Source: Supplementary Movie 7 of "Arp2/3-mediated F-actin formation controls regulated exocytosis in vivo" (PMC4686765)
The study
The authors film regulated secretion in salivary glands dissected from third-instar Drosophila larvae and cultured ex vivo. The gland cells hold large secretory granules (3-8 µm across) filled with mucin cargo, which fuse with the apical plasma membrane and release cargo into the gland lumen. The study asks what the actin cytoskeleton does in this process.

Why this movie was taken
It is part of the basic description of individual secretion events in actively secreting glands; no actin drug or RNAi is described for it. The glands express two reporters, shown side by side: left, green, PLCδ-PH-EGFP, which binds the membrane lipid PI(4,5)P2 (PIP2); right, red, Lifeact-RFP, which labels F-actin. The cargo is not labelled. Live confocal imaging; the printed clock runs from 00:00:00 to 00:08:10 (read as h:min:s, about 8 min). Scale bar 5 µm. No structure is labelled in the frames.

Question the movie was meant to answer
Do the PIP2 reporter and the F-actin reporter change at secreting granules, where, and how are the two signals related in time?

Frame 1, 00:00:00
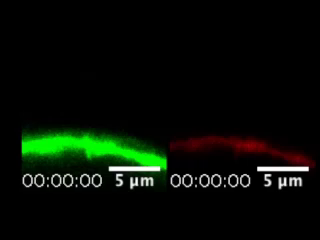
The band crossing the field is most likely the apical surface of a salivary gland cell, the membrane across which mucin ("glue") cargo leaves for the lumen. Beneath it, the cytoplasm should hold large granules, but neither their cargo nor, before fusion, their membrane is expected to carry a label here. In exocytic cells generally, the plasma membrane is rich in PIP2, which helps dock and fuse vesicles and recruits actin regulators, whereas secretory granule membranes contain little. When a granule fuses, a pore joins the two membranes, so PIP2 could spread into the granule membrane or be made there, and actin could then assemble around it. The two reporters can test whether these steps occur, and in which order.

At time zero the surface appears to be at rest. PLCδ-PH-EGFP is concentrated along the apical membrane, saturated enough to hide modest differences, and Lifeact-RFP follows the same contour more weakly and unevenly, consistent with a cortical actin layer. Neither reporter outlines a granule-sized ring, so no fused granule is evident in this plane. A short PIP2-rich spur, with only faint F-actin, juts from one face; it could be a membrane fold, a cell-cell contact or a remnant of earlier secretion. This frame alone does not establish which side is lumen.

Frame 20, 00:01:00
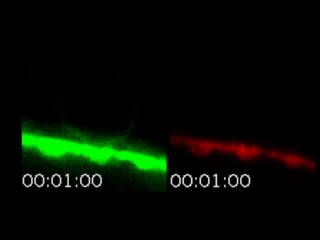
A large granule probably lies against the apical membrane, not yet clearly fused. By 00:50 to 01:00, PLCδ-PH-EGFP shows very faint, steep traces rising from the upper face of the apical membrane, roughly 7 µm apart. That spacing fits the sides of a large granule, but the signal is barely above background and the outline is incomplete. It could be unbound reporter in the thin cytosol around an unfused granule or the first PIP2 on a fused one; Lifeact-RFP shows no matching contour. Either way it would place the cytoplasm above the band and the lumen below.

Meanwhile the apical surface itself remodels: its arch flattens, perhaps because a granule presses on it, though tissue drift could contribute. The spur broadens into a rounded lobe within about 15-30 s, and by 01:00 three shallow lobes line the lower face. Lifeact-RFP is concentrated in the same lobes, so they are probably actin-supported folds of the apical membrane rather than whole granules, which would be larger.

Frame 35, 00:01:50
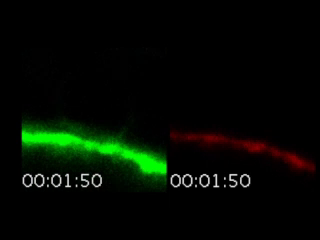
The apical surface is smoothing out, and no granule has visibly fused. Two of the three lumen-facing lobes shrink gradually over about 40 s, while the third, farthest down the slope, persists. Lifeact-RFP thins and dims as the lobes flatten, leaving patches at the middle and persisting lobes, so membrane folds and their actin seem to be lost together. The cell could be retrieving folded membrane or pulling it taut, though a focus shift could contribute. By 01:40 the band is also thinner and dimmer in PIP2 between the first two lobes.

The faint traces above the membrane neither brighten nor close into a ring over 50 s, and gain no F-actin. They therefore more likely mark unbound reporter in thin cytosol around a large unfused granule than PIP2 on a fused one. The thinned stretch lies between their bases, so the granule may be pressing there, but docking is not shown.

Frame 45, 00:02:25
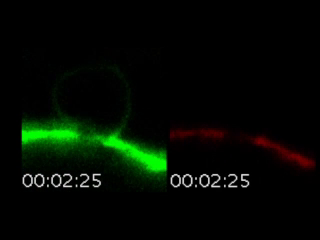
The granule has now most likely fused with the apical membrane, and its own membrane is gaining PIP2. In other work on this gland, this kind of PIP2 reporter marks granules that have fused and is absent from unfused ones (PMC11588341). PLCδ-PH-EGFP begins to rise along the granule's sides from about 01:55-02:05, forms a faint, nearly complete ring by 02:10 and strengthens through 02:25. The ring is about 7 µm across and rests on the earlier traces, supporting the idea that they bordered this granule before fusion and that the lumen lies below. The sides gain signal first: the far pole reaches their 02:10 level only around 02:25. That gradient fits PIP2 entering from the apical membrane through the pore and spreading outward, though synthesis that starts near the pore would look similar.

At the contact site, the apical band was already thinning and now opens into a gap of about 2 µm, where PIP2 falls to a haze and Lifeact-RFP nearly disappears, mostly from 02:10 onward. This probably reflects a widening pore or local clearing of the actin cortex; cargo release itself is not visible.

Lifeact-RFP still shows no ring, so detectable PIP2 precedes detectable F-actin on this granule by at least 15 s.

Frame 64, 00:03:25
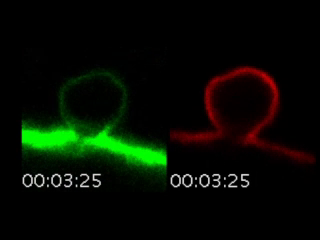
The gland cell is now building an actin coat around the fused granule. PLCδ-PH-EGFP on the granule membrane keeps strengthening until about 03:15-03:20, then levels off, and its far pole evens up with the sides by about 02:55. Lifeact-RFP first shows at 02:50 as short segments, one on the side next to the cortex and one along the opposite side. This is about 40 s after the PIP2 ring became clear, close to the roughly 50 s between fusion and F-actin reported for this gland (PMC10501449). By 02:55 it traces the whole granule, weakest toward the far pole and one shoulder, and by 03:15-03:25 it outshines the apical cortex. A fast spread from the cortex, as reported for other granules in this gland, would fit, but at 5 s per image it cannot be told from near-simultaneous assembly. PIP2 probably helps recruit actin regulators, but the order alone does not prove it; in other work on this gland, Rho1 and a formin start the assembly and Arp2/3 follows.

The granule narrows from roughly 7 to 6.5 µm and becomes slightly angular, so squeezing and cargo loss may be starting. The coat stays weak at the mouth. The PIP2 gap there narrows to under 1 µm, so the pore may be constricting or shifting out of plane.

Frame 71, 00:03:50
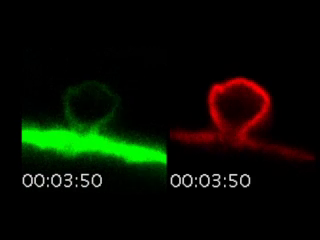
The granule is now shrinking inside its actin coat, probably because actomyosin squeezes cargo into the lumen. It narrows from about 6.5 to just over 5 µm and its far pole moves about 1 µm toward the apical surface while Lifeact-RFP keeps brightening. If it is roughly spherical, it has lost about half its volume in 25 s. The granule also buckles: one shoulder dents inward where F-actin thickens, and the opposite side sharpens into a corner, suggesting uneven pulling. Myosin II drives this squeezing in other work on this gland, but it and the cargo are unlabelled here.

The PLCδ-PH-EGFP outline grows fainter at the far pole and follows the dent, and a weak signal begins to appear inside the F-actin ring. Total reporter on the granule falls by only about a fifth, in step with its shrinking outline. PIP2-bearing membrane folding inward as the coat contracts explains this at least as well as PIP2 being consumed.

The sides converge into a funnel, and the PIP2 gap closes by about 03:45. Glare from the saturated apical membrane could hide a narrow pore, so sealing is not shown; continued shrinkage suggests an outlet remains.

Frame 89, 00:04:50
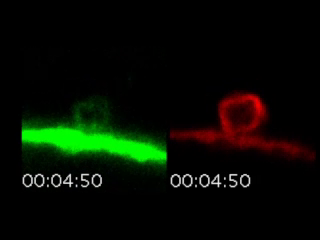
The granule keeps contracting while its PIP2-bearing membrane crumples inward, and its actin coat is starting to come apart. It narrows from about 5.4 to 3.7 µm and its far pole drops toward the apical surface, mostly before 04:30. If the plane stays near its middle, over half the remaining volume is lost, presumably as cargo leaves.

PLCδ-PH-EGFP withdraws from the F-actin rim. By 04:15-04:35 it lies mainly inside the coat, as an irregular lining that encloses a dark space barely 1 µm wide, and by 04:50 this interior is brighter than the PIP2 outline was at 03:50. PIP2 has therefore not been lost from the granule; its membrane is probably folding up within the coat. Other work on this gland describes such membrane crumpling, with the granule membrane kept apart from the apical surface (PMC10501449). The dented shoulder flattens by 04:40, so the coat pulls more evenly or the tension there relaxes.

Lifeact-RFP stays strong until about 04:20, then dims, first at the far pole and the formerly dented side. The apical cortex dims far less, which favours local F-actin disassembly over bleaching, though a focus shift could contribute.

The funnel is replaced by a rounder base crossed by weak F-actin from about 04:20. The neck has narrowed or left the plane; sealing is unproven. Lobes grow again on the lumen face nearby.

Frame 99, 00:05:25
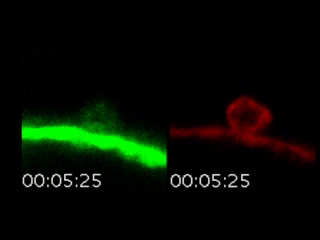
The granule has almost stopped shrinking while its actin coat continues to come apart, so the main squeeze is probably over. It narrows by less than a tenth in 35 s, whereas it lost over half its remaining volume in the previous minute. Lifeact-RFP dims around the whole granule, most clearly between 05:05 and 05:15 on the bright shoulder that had outlasted the rest. The cortex dims much less, again favouring local F-actin disassembly. The granule also tilts along the apical surface and draws out a corner, so the remaining tension is probably uneven.

PLCδ-PH-EGFP still fills the space inside the F-actin coat, as a compact, irregular body that is strongest around 05:00-05:10. F-actin is therefore declining before granule PIP2 does. By 05:25 that body loses its internal structure and becomes a diffuse haze. The crumpled membrane may be starting to lose PIP2 or packing too tightly to resolve; a slight focus shift could add to the blur.

F-actin still joins the granule base to the cortex, but the pore is unresolved. The lumen-facing lobe beneath it shrinks, so that growth was transient.

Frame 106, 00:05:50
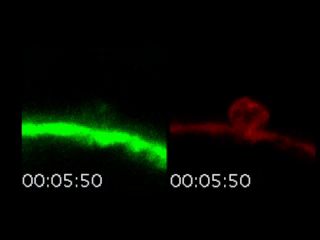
The granule's crumpled membrane now loses nearly all detectable PIP2 while the granule contracts only slightly, so this looks like late collapse. The granule narrows by less than a tenth in 25 s. Its drawn-out corner rounds off, suggesting that tension is relaxing or evening out.

PLCδ-PH-EGFP above the membrane falls by about half to the level of the surrounding haze, except for a small spot near the far pole. Because the granule's outline barely changes, shrinkage does not explain this drop, and it comes well after F-actin began to decline. PIP2 may be consumed or the membrane retrieved, though a focus shift could contribute. From about 05:40 Lifeact-RFP has a matching spot just inside the rim, and F-actin fills more of the hollow. This fits membrane and actin crumpling inward together, though the plane may be grazing the coat.

At the granule base, F-actin gathers into a patch overlying a regrowing PIP2-rich lobe on the lumen face, and a second lobe sharpens farther down the slope. The apical membrane therefore folds and flattens repeatedly within tens of seconds. The basal lobe could hold membrane delivered by the granule, but the distant one points to more general remodelling. The pore remains unresolved.

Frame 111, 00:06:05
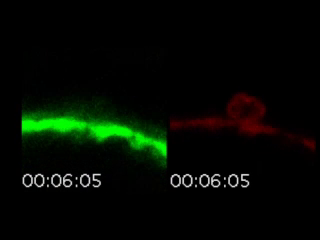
The apical membrane is remodelling again at the granule's base, while the granule persists as a weakly contracting, actin-coated remnant. Between 05:55 and 06:05, PLCδ-PH-EGFP thins beside the basal lobe until a narrow notch, roughly 0.5 µm wide, nearly splits the band under one half of the granule. This could be the old pore coming back into plane or reopening, but Lifeact-RFP shows no clear break there, and the band also thins farther down the slope, away from the granule. Folding of the apical membrane therefore explains it at least as well.

The granule narrows by less than a tenth and loses its last PIP2 spot by 06:00, so its F-actin coat now outlives all detectable PIP2. The hollow within the coat becomes clearer again, so the F-actin that had seemed to fill it was probably the plane grazing the coat. Lifeact-RFP dims on cortex and granule alike, so focus or bleaching may contribute this time.

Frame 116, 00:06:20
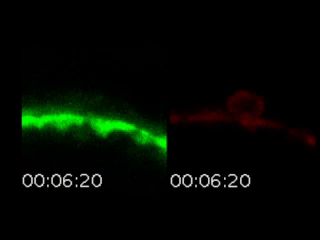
The granule remnant changes little and moves with the apical surface as a unit. The whole surface shifts about 0.5 µm toward the cytoplasm in 15 s, up and down the slope alike, and the granule's far pole moves almost as far. Its height above the membrane therefore falls by only a few percent, with little change in width. Tissue movement explains this; absorption of the granule into the surface is not shown.

The PIP2 notch beneath one half of the granule persists for the full 15 s, so it is not flicker. It widens slightly by 06:15, and faint PIP2 signal then hangs on its lumen side. Lifeact-RFP still shows no matching opening, so a reopened pore remains less secure than a fold tilted through the plane. Shallow new lobes also form along the neighbouring apical membrane, away from the granule, supporting broader remodelling.

The F-actin coat dims further but stays hollow, with no PIP2 ring returning. Much of the cortex dims as well, so disassembly cannot be separated from focus change or bleaching here.

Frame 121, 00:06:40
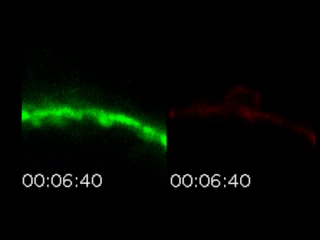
The granule's actin coat is coming apart again, now more clearly as a local process. Lifeact-RFP on the granule dims steadily from 06:25, going from about as bright as the neighbouring cortex to clearly fainter, and by 06:40 the rim is patchy and angular, with a weak stretch between the far pole and one side. The cortex changes much less, and its gap farther down the slope fills in, so bleaching or focus alone explains the loss less well than before. The remnant's height above the membrane falls by about a tenth, consistent with slow late collapse, although the whole surface also shifts toward the cytoplasm and carries the granule with it. No PIP2 ring returns.

Beneath it, the apical membrane is smoothing. PLCδ-PH-EGFP gradually bridges the notch along its cytoplasmic side, leaving a thin, weak stretch, while the neighbouring lobe shrinks. A fold relaxing or a pore closing would both look like this.

Up the slope from the granule, a faint, diffuse PIP2 signal is building on the cytoplasmic side of the apical membrane. It has no outline and no F-actin, and could be membrane just outside the plane.

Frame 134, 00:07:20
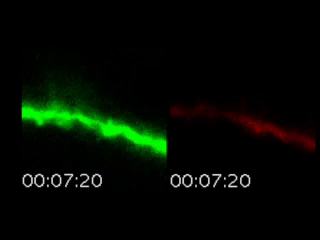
The granule's actin coat disappears, ending the visible life of this secretion event about four and a half minutes after F-actin first appeared on it. Lifeact-RFP on the rim fades gradually and is barely visible by 07:10; by 07:20 only a wisp remains above the cortex. The ring stays hollow, at about 2.5-3 µm wide, as it fades, so the coat is probably disassembling around a remnant rather than squeezing it to nothing. The remaining membrane could be absorbed, recycled or simply unlabelled, and the remnant could also have left the plane.

Next to it, up the slope, the diffuse PIP2 signal grows into a mound about 4-5 µm wide rising well into the cytoplasm, roughly twice as bright as at 06:30. The cytoplasm down the slope does not change, so this is not a general rise in haze. A second granule that has fused just outside the plane and is gaining PIP2 would look like this; out-of-focus apical membrane is the alternative. It has no F-actin yet.

The apical cortex gains both F-actin and PIP2, strongest down the slope, which rules out bleaching as the main cause of the coat's loss. Cortical actin may be rebuilding, but the surface's tilt toward the lumen also fits a shifting plane. PLCδ-PH-EGFP largely fills the thin stretch under the granule, though pore closure is not resolved.

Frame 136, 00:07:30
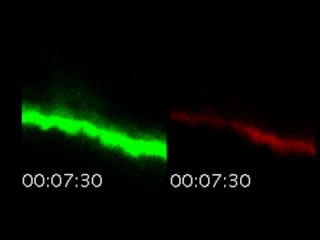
A second granule may be starting to gain F-actin just as the first one's coat vanishes. At 07:25-07:30 a very faint Lifeact-RFP haze appears within the diffuse PIP2 mound up the slope, roughly half a minute after that mound became distinct. At 07:25 the last wisp of the old coat is still present at its own site, about 2 µm away, so the two are separate structures. Neither reporter draws a rim, so this granule, if that is what it is, lies out of focus.

The apical surface nearly closes into a continuous band where the first granule had been. The last Lifeact-RFP wisp is essentially gone by 07:30. PLCδ-PH-EGFP fills the thin stretch beneath the former granule within 10 s, leaving only a step on its lumen face. Membrane continuity returns in this plane, but whether a pore sealed or a fold flattened is still unresolved.

The surface also moves toward the lumen, most strongly down the slope, where a broad lumen-facing bulge forms and Lifeact-RFP follows its contour. Falling tension or added membrane could let it bow outward, but the PIP2 band widens at the same time, so a tilting surface or focal shift probably contributes. The thicker band is therefore not good evidence for new PIP2.

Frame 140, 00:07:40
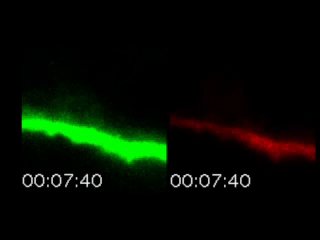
The apical membrane finishes smoothing over beneath the former granule, and its cortex becomes continuous again, while F-actin gathers at the possible second granule. Most of the smoothing happens by 07:35: the step and the neighbouring notch, still narrow points in the PLCδ-PH-EGFP band at 07:30, fill from the lumen side, and by 07:40 they have merged into one broad, shallow lobe, although smaller irregularities remain on the lumen face. Lifeact-RFP now bridges its weak stretch in the same region, so cortical actin probably reforms along the flattened membrane.

Up the slope, the Lifeact-RFP haze roughly doubles in 10 s and extends about 4 µm into the cytoplasm, filling the place where the PIP2 mound rose earlier. The mound itself is still present and has stopped growing. Neither has a rim, so the structure is probably seen out of focus, but F-actin is arriving after PIP2, as it did on the first granule.

Farther down the slope, the lumen-facing bulge sharpens into a point that also contains F-actin, so folding continues away from the granule site. The whole surface keeps shifting toward the lumen and its band thickens, so a tilting plane could produce some of this apparent filling.

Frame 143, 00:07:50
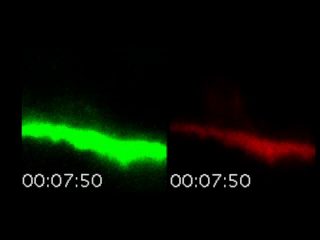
The second granule is gaining an F-actin outline, probably its own coat. The Lifeact-RFP haze acquires a faint boundary by 07:45, about 5 µm tall and wide, and by 07:50 one side is a distinct line running toward the cortex, while the far pole and other side remain barely visible. Its signal has risen by well over half in 10 s.

PLCδ-PH-EGFP shows only a diffuse mound there, with no ring. That mound, however, was present at this place for the better part of a minute before any F-actin, and it stops rising and begins to fade as F-actin builds. This is the order seen on the first granule, so a second fusion just out of focus is the best reading. It is not the old remnant, whose last wisp lay about 2 µm farther down the slope. The surface's continuing shift could be bringing the granule into view and adding to the apparent rise.

The apical membrane stays continuous in both reporters, but a small lobe and notch persist on its lumen face.

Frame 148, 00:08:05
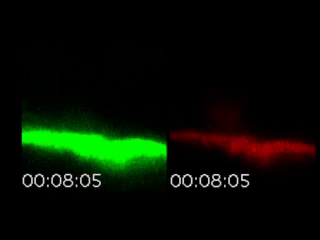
The second granule now contracts while its F-actin brightens, much as the first one did. By 07:55 two weak sides are visible; from 08:00 the far pole drops toward the apical surface, and by 08:05 the outline has become a diffuse, filled patch about a quarter shorter and narrower. Lifeact-RFP in it rises by about a third until 08:00 and then levels off, so the shortening is not just a coat fading from view. Actomyosin squeezing would explain it. The loss of the hollow and the lack of a sharp rim mean that the plane is only grazing the coat, so movement through the plane could exaggerate the change. PLCδ-PH-EGFP forms no ring, and its diffuse mound fades as the granule shrinks.

The apical membrane stays continuous. Its small lobe and notch flatten gradually, while the pointed, actin-containing bulge becomes broader and blunter and a shallow dip forms on the cytoplasmic face above it. Folding thus continues, although the surface also levels out and blurs, so tilt or focus change probably contributes.

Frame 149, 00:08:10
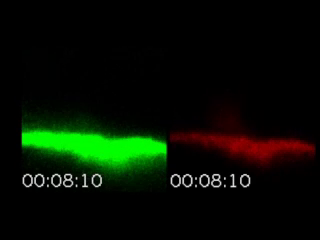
The movie ends with a continuous apical membrane and a second granule still contracting or slipping out of the plane. Over these last 5 s the F-actin patch above the cortex gets slightly shorter and narrower and loses some total signal, and the diffuse PIP2 there keeps fading. Further squeezing, a coat dissolving and a small focus shift all fit; the lumen-facing bulge softens and the cortex looks more diffuse, so focus probably contributes.

The answer to the movie's question rests mainly on the first granule. Its sides gained PIP2 by about 02:00-02:10 and its far pole about 15 s later; F-actin followed from 02:50. As the coat strengthened and the granule shrank, PIP2 withdrew from the rim into what is probably crumpled membrane inside the coat. It was lost only between about 05:15 and 06:00, after F-actin had begun to decline, and the fading coat outlasted it by about a minute. The second granule, though blurred, repeats the order PIP2, F-actin, contraction. That order fits PIP2 helping to start actin assembly, but two events without perturbation, one of them out of focus, cannot prove cause.

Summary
Salivary gland cells secrete by fusing large granules with the apical membrane. The fused granule then takes on a surface identity of its own, including an actin coat that probably helps expel cargo. Here one granule can be followed through this cycle. The apical membrane is rich in PIP2 and has a thin actin cortex throughout. Faint traces from about 00:50 probably bordered the unfused granule, and the band beneath thinned by 01:40. A PIP2 ring about 7 µm wide appeared by 02:10, most likely marking fusion; the far pole lagged the sides by about 15 s, and the ring levelled off around 03:15-03:20. F-actin appeared from 02:50 and outshone the cortex by 03:15-03:25. The granule then shrank quickly, to just under 4 µm by 04:50, while its PIP2 moved from the rim into the space inside the coat, probably as the membrane crumpled. F-actin declined from about 04:20; granule PIP2 was lost later, by 06:00. The still-hollow coat faded by 07:10-07:20, when the apical membrane was largely continuous again. Beside it, a diffuse PIP2 mound grew from about 06:40, gained F-actin from 07:25-07:30 and then shrank, probably a second secretion event out of focus. Cargo, myosin and the pore were not resolved.

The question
The movie answers the question clearly for one granule, and a second, blurred one agrees. Both reporters change around the granule membrane: PIP2 first (02:10-02:25), then F-actin about 40 s later (02:50-03:25). PIP2 spreads from the sides to the far pole (02:10-02:55); F-actin covers the granule within about 5 s of first showing, too fast here to establish a direction. As F-actin strengthens and the granule shrinks, total granule PIP2 falls roughly in step with the outline and shifts inside the coat (03:50-05:05). Its real loss comes at about 05:15-06:00, and the coat outlives it by about a minute (the 06:05 frame shows F-actin without a PIP2 ring). The order fits PIP2 helping to start actin assembly, but does not prove it. Different reporter sensitivities could alter the apparent lag, and fusion time is inferred from PIP2 itself.

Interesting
First, granule PIP2 stays far below apical PIP2 although the membranes are probably connected, while granule F-actin exceeds cortical F-actin (03:25). The neck may restrict lipid exchange, as other work on this gland reports (PMC10501449), or granule PIP2 may be consumed locally; apical folding could exaggerate the difference. The contrast is clear, its cause uncertain. Photobleaching the reporter on the granule with a lumen dye marking the pore, and perturbing PIP2 phosphatases or phospholipase C, would test this.

Second, the PIP2-bearing membrane gathers inside the contracting coat (04:15-05:10) and a hollow coat about 2.5-3 µm wide fades without collapsing fully. This fits the membrane crumpling and being retrieved, as other work proposes (PMC10501449), more readily than flattening into the surface, as reviewed elsewhere (PMC10038153). The inward shift is fairly secure, the membrane's fate is not, because the plane moves. Volumetric imaging with membrane, cargo and endocytic markers could decide.

Third, actin-containing lobes form and flatten on the lumen face within tens of seconds, before fusion and away from the granule. They may store or recycle membrane. Remodelling is fairly secure, its function a guess. Faster volumetric imaging, with and without blocked endocytosis or secretion, would help.

